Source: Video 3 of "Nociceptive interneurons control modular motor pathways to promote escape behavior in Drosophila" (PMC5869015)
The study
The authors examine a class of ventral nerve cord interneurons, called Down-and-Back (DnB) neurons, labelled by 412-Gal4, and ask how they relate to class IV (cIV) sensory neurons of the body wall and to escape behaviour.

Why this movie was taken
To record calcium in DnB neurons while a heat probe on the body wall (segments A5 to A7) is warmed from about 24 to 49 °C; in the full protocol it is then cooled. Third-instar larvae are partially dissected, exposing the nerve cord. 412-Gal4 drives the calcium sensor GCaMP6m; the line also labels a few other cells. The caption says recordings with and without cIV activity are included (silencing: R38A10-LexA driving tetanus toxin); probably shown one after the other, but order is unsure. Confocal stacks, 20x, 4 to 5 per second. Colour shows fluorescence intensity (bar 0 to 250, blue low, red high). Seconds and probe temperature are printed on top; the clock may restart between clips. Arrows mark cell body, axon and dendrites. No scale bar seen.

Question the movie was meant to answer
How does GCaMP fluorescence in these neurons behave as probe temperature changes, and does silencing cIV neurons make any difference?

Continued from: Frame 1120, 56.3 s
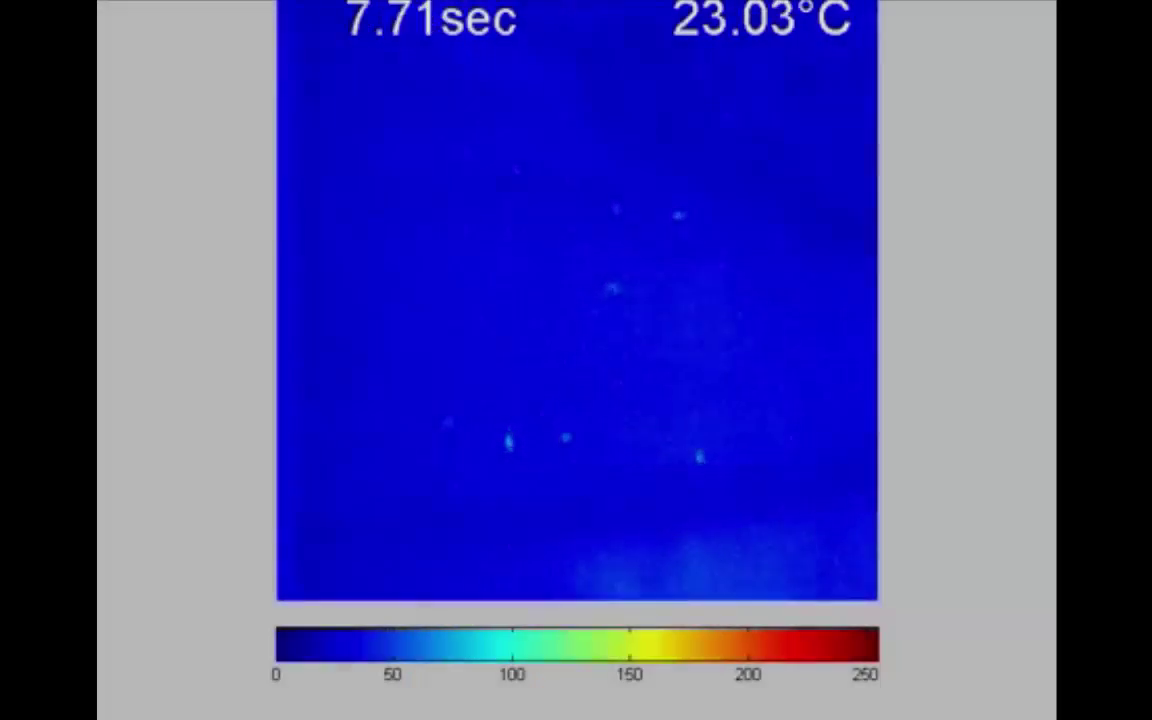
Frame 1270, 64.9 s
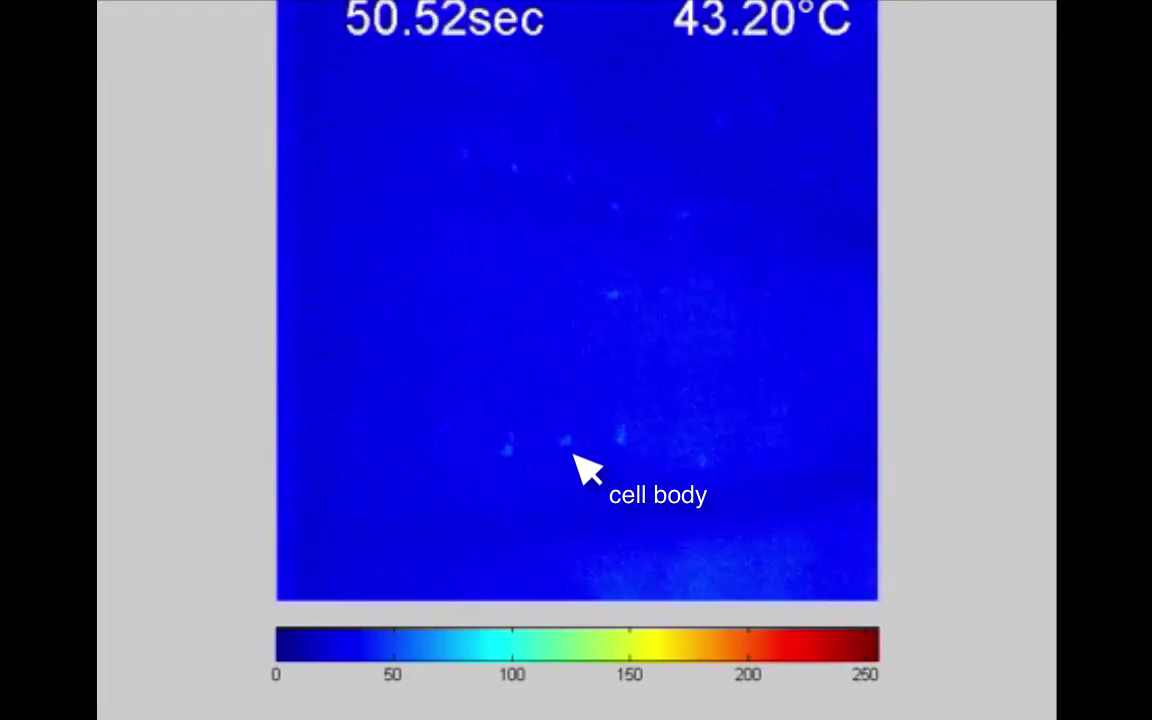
With their class IV neurons expressing tetanus toxin, this larva's DnB cells pass into the noxious range without a clear calcium rise. While the probe warms from 23.0 to 43.2 °C over 43 s of printed clock, the arrowed soma stays near 50, its resting level. The brighter cell beside it eases from about 65 to 50, and no axon or dendrite emerges. The control's arrowed soma also rested near 50, yet it jumped to about 80 at 38.4 °C with neurites alight, and its neighbour passed 105; the first larva's axon reached about 120 by 42 °C. The missing early response is what loss of heat-evoked cIV transmitter release should produce if that release drives DnB cells.

Near 43 °C a new spot of about 50 to 55 appears in the arrowed row while its outermost cell fades. Far-group cells also dim, so a focus shift is more likely than recruitment, and it could also hide a small response. The control's lasting rise came above 42.5 °C, so the hotter phase remains the stronger test.

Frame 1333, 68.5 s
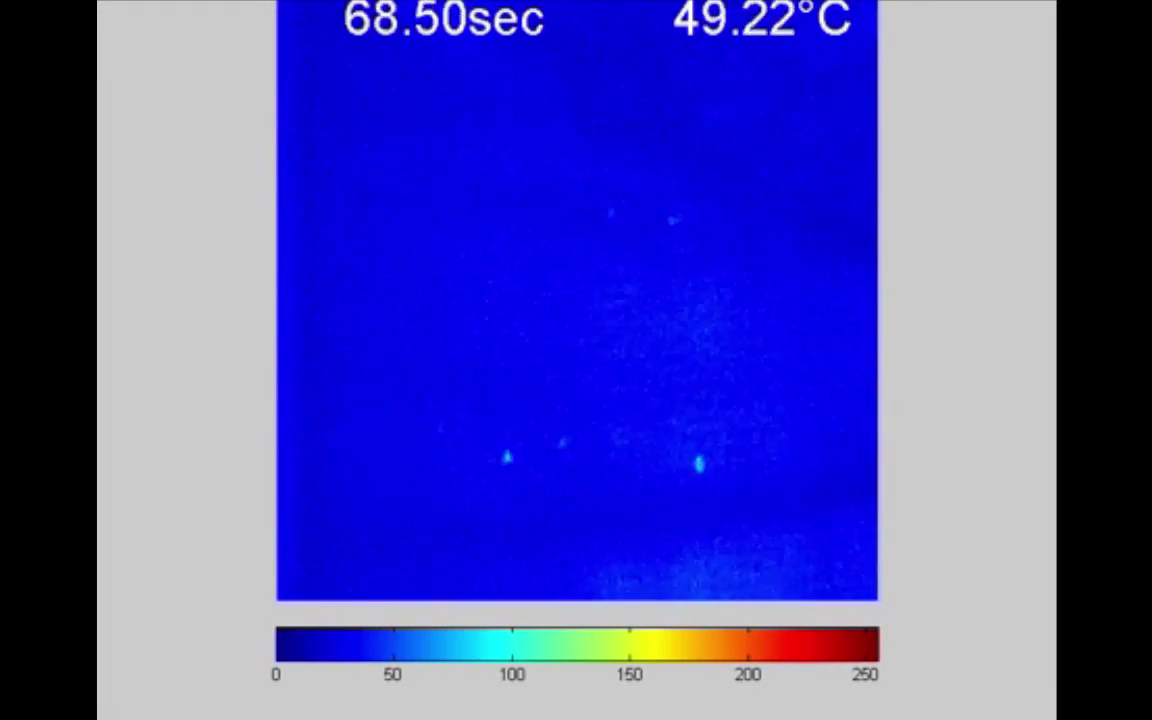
Through the hotter phase that my last note called the stronger test, the toxin-expressing larva's DnB cells still show no heat-evoked calcium surge. As the probe climbs from 43.2 to 49.2 °C, the arrowed soma fades almost into the background near 45 to 46 °C, then returns only to about 50, its resting level. The control's arrowed soma, which rested at the same level, reached about 145 by 48 °C, and the first larva's left the top of the scale. No axon or dendrite lights up. This fits DnB excitation depending largely on cIV transmitter release.

Two row cells do brighten, from about 50 to 75 and 80. One ends only slightly above its own resting level, but the other ends about 30% above and is still rising when the clip stops. The spot that appeared near 43 °C fades by 48.4 °C, and far-group cells fade and partly return, so cells are probably moving through focus. A small residual response from incomplete silencing or another heat input remains possible, and one larva per condition is suggestive only.

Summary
In the larval body wall, cIV sensory neurons detect noxious heat and release transmitter in the nerve cord, which can excite DnB interneurons. GCaMP6m reports the resulting calcium entry. In all three larvae, labelled cells rested at low calcium near 23 to 24 °C (0.8–2.2, 28.2–29.6 and 54.9–56.3 s).

In the first larva, neurites lit up from about 38 °C and reached 120 to 150 by 42 °C (by 10.8 s). Two somata then left the top of the scale by 45.7 °C before falling to rest or below while heating continued (by 17.5 s). In the second, probably the toxin-free control, two neighbouring cells and their neurites jumped briefly at 38.4 °C (before 38.2 s); three cells then rose in swings to two to four times their resting level and stayed raised near 50 °C (38.2–44.5 s). In the third, with tetanus toxin in cIV neurons, the arrowed soma stayed at or below its resting 50 and no neurite lit up through 49.2 °C (64.9–68.5 s). The late threshold suits a nociceptive relay. No recovery at harmless temperature was shown.

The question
The movie answers partly. DnB calcium stays low during mild warming and rises from about 38 °C, strongly in the first larva (by 10.8–17.5 s) and clearly in the control (38.2–44.5 s). With cIV output silenced, no comparable surge appears (64.9–68.5 s). The best comparison is between the arrowed somata of control and toxin larvae: both rest near 50, but the control's reaches about 145 and the toxin larva's only about 50. This supports cIV transmitter release as a major drive. It is not decisive, because there is one larva per condition and cells moved through focus. One toxin-larva cell ends about 30% above rest and still rising, so a weak residual response remains possible.

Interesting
1. In the first larva, the axon brightened near 39 °C but its soma surged only above 44 °C. Excitation may begin in the neurites, with calcium building slowly in the cell body. Moderately sure of the order, less of the cause. Fast volumetric imaging, with voltage and calcium sensors in single DnB cells, could test it.

2. The first larva's response collapsed during heating, while the control's persisted. Most of the collapse preceded a shift of the cord that then deepened the dip. Synaptic depression, inhibition or cIV failure could explain it. Low to moderate confidence. Simultaneous cIV and DnB imaging with a calcium-insensitive red marker, during long heat steps and with inhibition blocked, would separate these.

3. The heated control cells waxed and waned about every 13 s, and a cell across the cord swung with the arrowed soma. A motor rhythm may modulate DnB excitation, as spontaneous waves repeat every 6 to 8 s in isolated cords (PMC4637366), but slow movement through focus could look the same. Low confidence. Imaging DnB cells with motor neurons and a calcium-insensitive marker would test this.

